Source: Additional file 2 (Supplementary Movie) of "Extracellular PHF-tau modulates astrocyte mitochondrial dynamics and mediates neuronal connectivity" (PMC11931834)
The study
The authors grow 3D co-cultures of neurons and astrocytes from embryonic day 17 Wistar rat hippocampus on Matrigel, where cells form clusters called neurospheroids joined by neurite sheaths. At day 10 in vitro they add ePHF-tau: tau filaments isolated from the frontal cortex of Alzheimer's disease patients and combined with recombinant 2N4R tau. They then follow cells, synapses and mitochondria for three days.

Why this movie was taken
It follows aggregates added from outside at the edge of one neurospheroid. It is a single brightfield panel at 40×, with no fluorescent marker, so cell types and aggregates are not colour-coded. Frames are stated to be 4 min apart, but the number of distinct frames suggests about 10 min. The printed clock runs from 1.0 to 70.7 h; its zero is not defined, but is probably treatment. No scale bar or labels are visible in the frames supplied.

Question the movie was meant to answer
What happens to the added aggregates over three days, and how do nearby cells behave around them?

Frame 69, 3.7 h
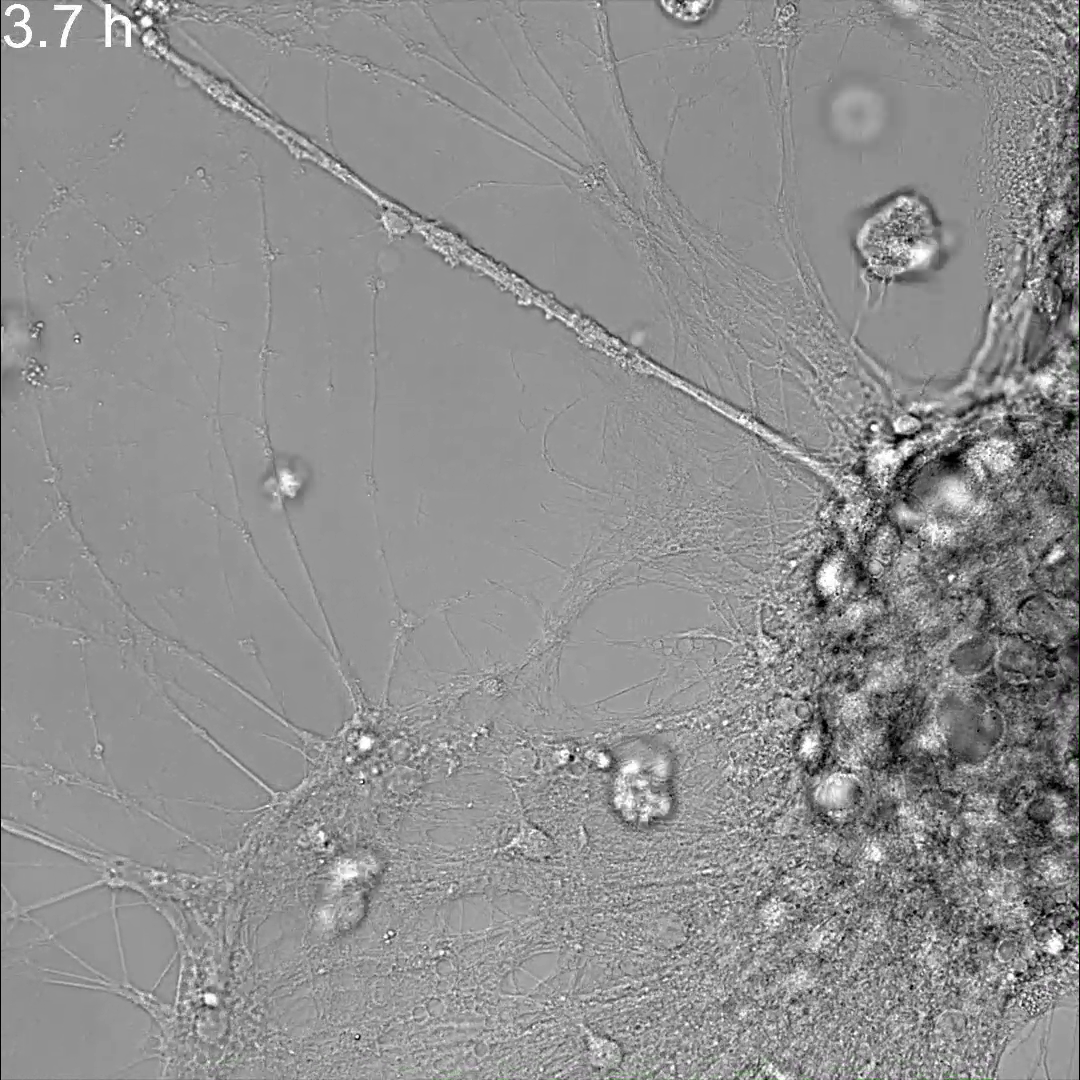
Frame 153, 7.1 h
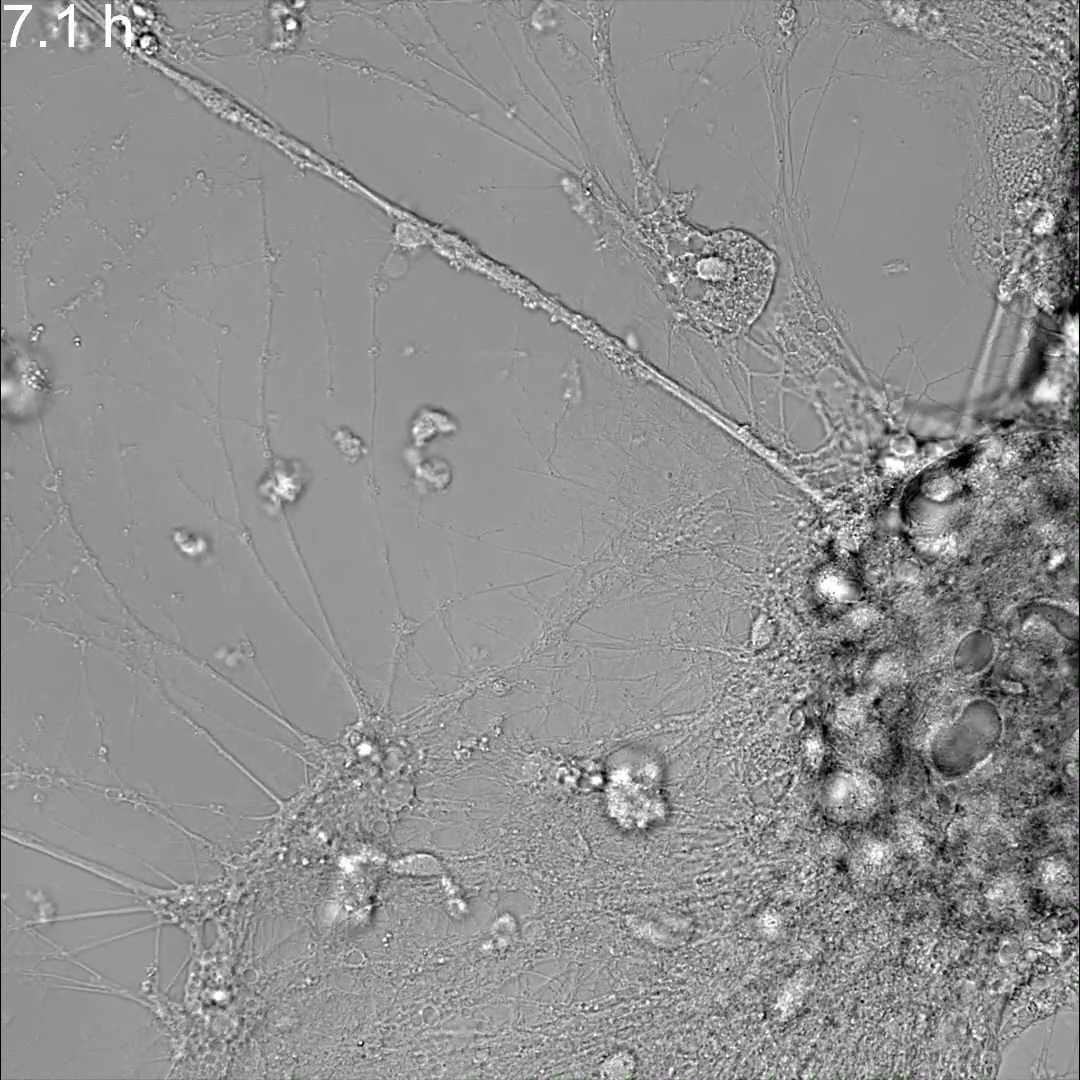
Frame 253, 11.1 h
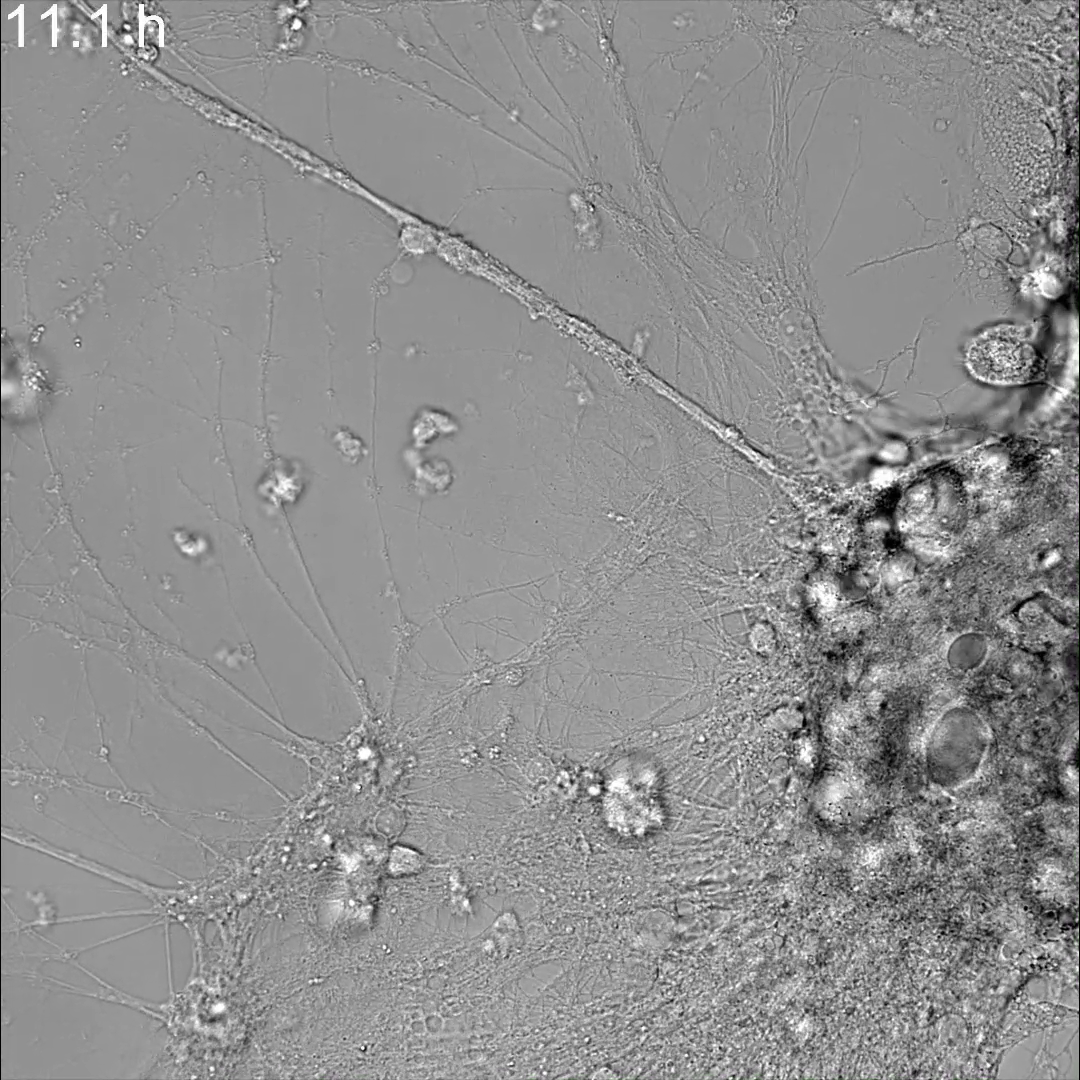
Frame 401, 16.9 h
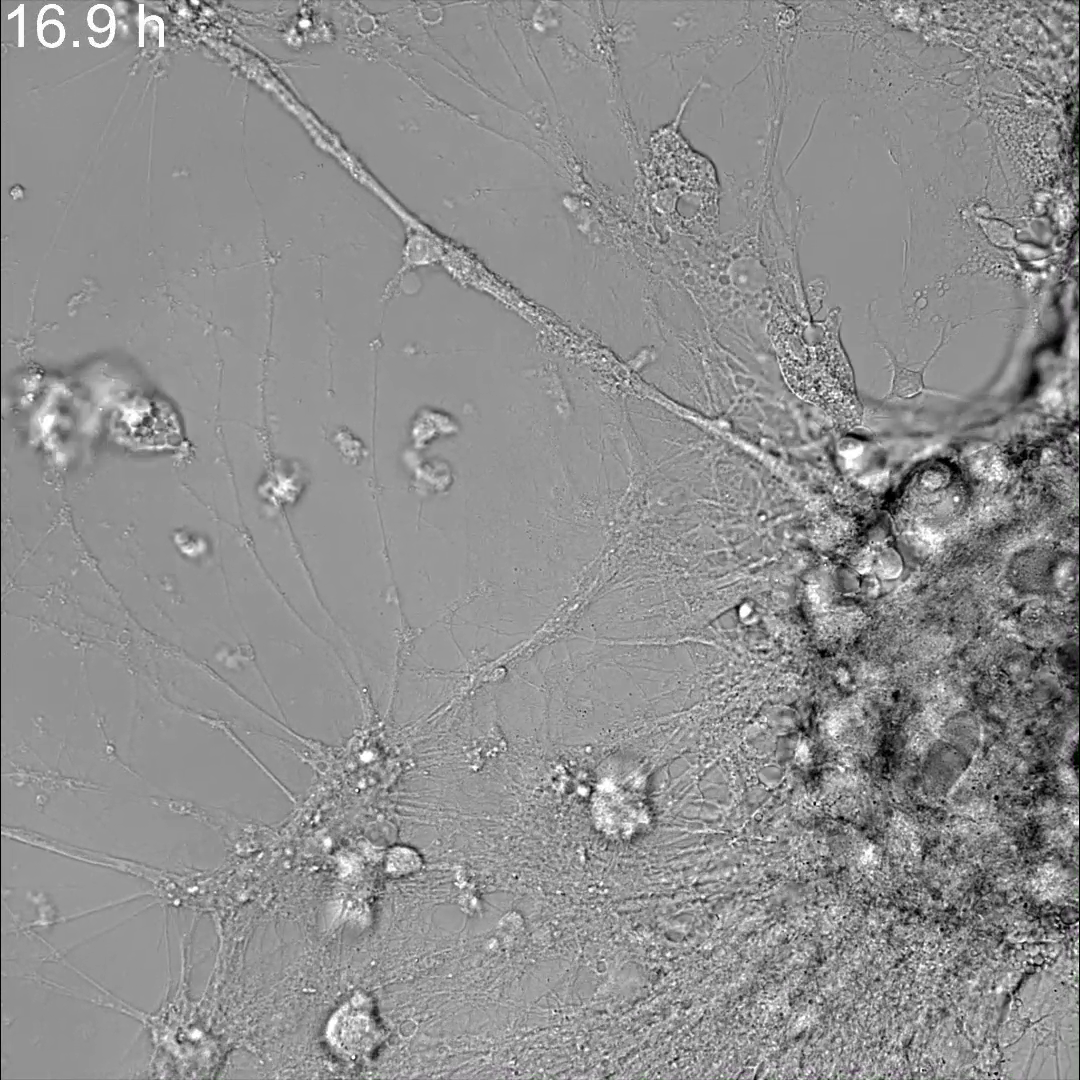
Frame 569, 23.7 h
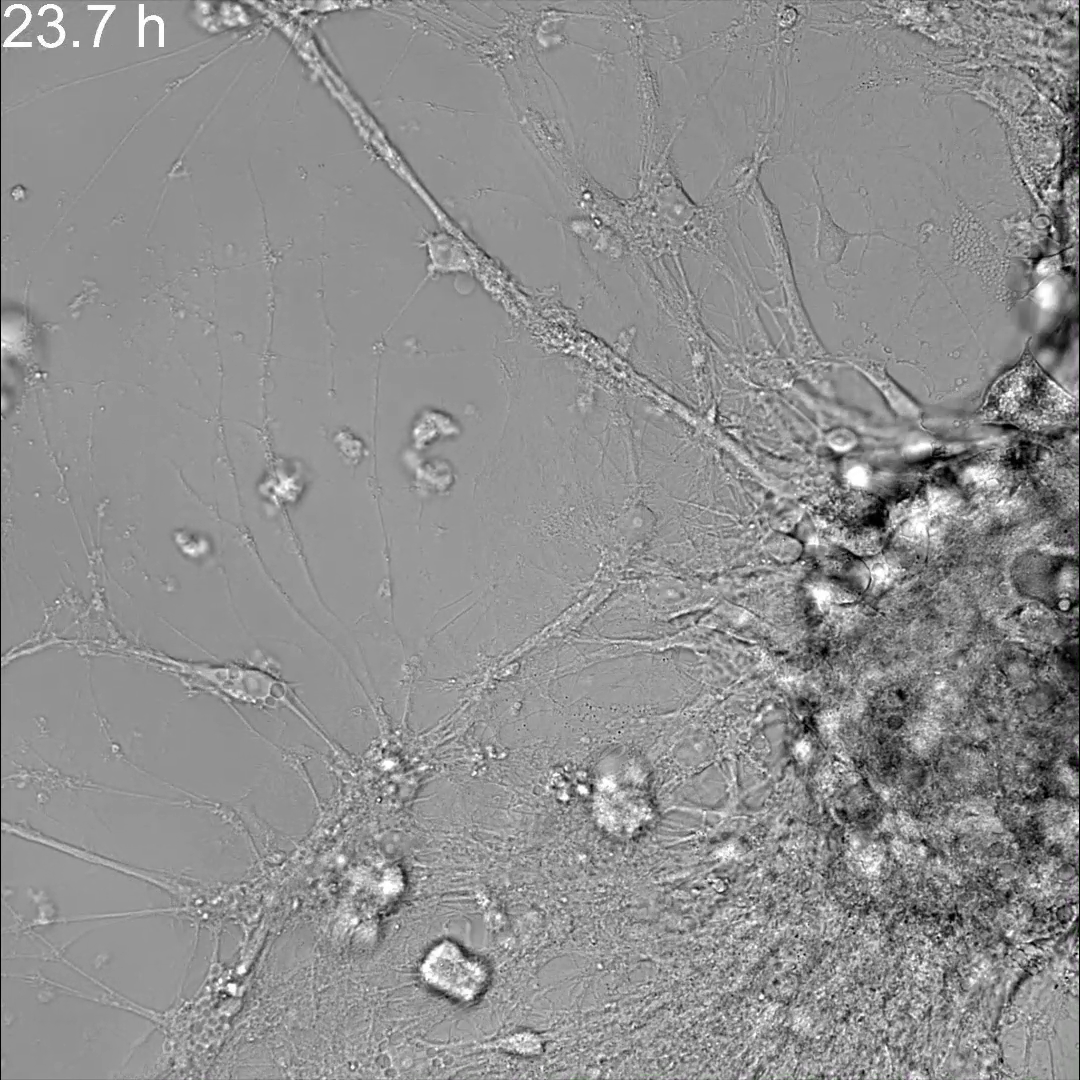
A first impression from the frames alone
Long delay before open-field clumps are handled, then nearly all are collected within about ten hours. Seen: the clumps lie almost still from their arrival (about 3.7-6.5 h) until about 36 h. A foamy cell even passes against the rosette at 28.2 h without moving it. At 36.0-38.0 h a foamy cell drags pieces, the vacuolated cell then takes over, and the open field is nearly clear by about 46.4 h. Inference: this could be a change of state (aggregate becoming coated or sticky, glia becoming activated, neurite anchors failing) or simply the chance arrival of a capable cell. Only one field is shown.

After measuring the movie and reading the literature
Clumps mostly wait until a cell arrives
Three added tau clumps lay still for about a day and a half while cells almost never touched them, but two other clumps in the same movie were swallowed or dragged much earlier, so the wait is not a fixed delay; whether a touch later becomes more effective cannot be told from one movie.

First, what the claim needs and lacks. A change over time in what a contact does can only be tested across many fields; here there is one movie, and the early contacts on the three clumps come from one cell pass. Taken on those clumps alone, the counts go against my reading: 0 of 3 early contacts, but 5 of 6 late ones, carried a clump more than 20 px (p = 0.048, or 0.29 if the pass counts once).

The stillness is real. Rosette, neighbour and bead, 3 of 3, stay within 3 px from 6.2 to 23.7 h. Lasting cell transport begins at 35.9-38.0 h, and they leave the open field for the left mass by about 46-47 h.

The wait is mostly absence of contact. No moving object came within 20 px of any of the three before 28.1 h except an instrument at 23.8 h; one foamy cell then passed. Contrary to the first reading, this pass shifted the bead about 8 px and the rosette about 4 px, but not the neighbour. That is displacement, not transport.

Nor was handling absent elsewhere. In the upper right a clump present by 3.9 h was engulfed by 4.1 h, apparently the event of Fig. 1e. In the open field a faint clump, still until about 21 h, was drawn 30-40 px by the vacuolated cell from about 22 h and held at its edge. With these, early contacts are 2 of 5 and late 5 of 6 (p = 0.24, by hand). And the late phase is not one sweep: after being dropped at 38.2 h the neighbour lay still 7.6 h until touched again.

The largest open-field clump was lost during the 23.8 h handling, not collected.

So the fixed 36 h delay is refuted for this field by two earlier cases, and rare encounter is the best account of the wait (about 70%). Seen: contact times, displacements and early cases. Untested: why cells converge at 36-46 h, and whether aggregate or glia change. The network near the bead from about 18 h did not reach it until 35.7-35.9 h, which leaves room for a change in cells. The claim extends to these clumps only.

The nearest paper is the source. Fig. 1c shows this field with clumps at 36 h and cleared by 60 h, and Fig. 1d a gradual mean decline from about 10 h. New here are only the contact census and the handling loss, useful as cautions for count curves. The finding is ordinary.

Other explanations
Contacts become more productive with time, by aggregate coating or stickiness (about 10%). For: 0 of 3 versus 5 of 6 on the original clumps. Against: 1 of 1 fresh clump engulfed at about 4 h and 1 of 1 faint clump dragged at about 22 h.

Glia become activated or reach further (about 12%). For: same counts; textured area in the open field rises from 0.009-0.017 to 0.154-0.249; the bead is first reached at 35.7-35.9 h after about 17 h with the network nearby. Against: mobile, engulfing cells from 3.9 h; the area measure includes the incoming left mass; no untreated movie.

Neurite anchors fail (about 4%). For: rosette is tethered and springs back at 28.3 h. Against: taut neurites remain attached while it is moved at 38-41 h.

Liquid handling at 23.8 h reset timing (about 4%). For: removed one clump and shifted two. Against: remaining clumps then stay put until touched at 28.1 h and 35.9 h; faint-clump transport began before it.

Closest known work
PMC11931834 (source, opened): nearest; same field, same persistence and clearance, described as progressive over about two days. Left over here: the contact census, the dropped-and-waiting neighbour, and loss of one clump to handling.
PMC10898102 (opened, passages): human astrocytes and AD-brain tau fibrils, time-lapse for 3 days after wash; ingestion and transfer between cells; no first-contact delay.
PMC8173980 (opened, passages): astrocyte-microglia co-culture, aggregates, time-lapse; transfer between cells; no delay measure.
PMC10820749 (opened, passages): zebrafish Mueller glia hand apoptotic cargo to microglia; different target.
PMC8372545, PMC12205603 (search result only, not opened): glial uptake of A-beta; astrocyte processing of AD tau.

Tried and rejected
Drift: rejected, since two clumps step while the neighbour does not. Duplicate frames: all kept frames differ. Low-correlation tracks (below about 0.6) were not used as positions; neighbour re-tracked. Annulus texture as a contact count: dropped after 36 h because moved clumps enter it. Sheath-side clump at (580,202): tracking good in only 34 of 74 frames, with a foamy cell nearby at about 7 and 17 h but no clear contact, so not counted. I first counted the faint clump as not moved, from a lost track (test in a check with 1 of 5, p = 0.08); close view reversed this. Contacts with left and lower piles were not counted because outcomes could not be separated. Not possible here: other fields, untreated cultures, pre-exposed cells, coated aggregate. The gap measure misses faint or static processes.

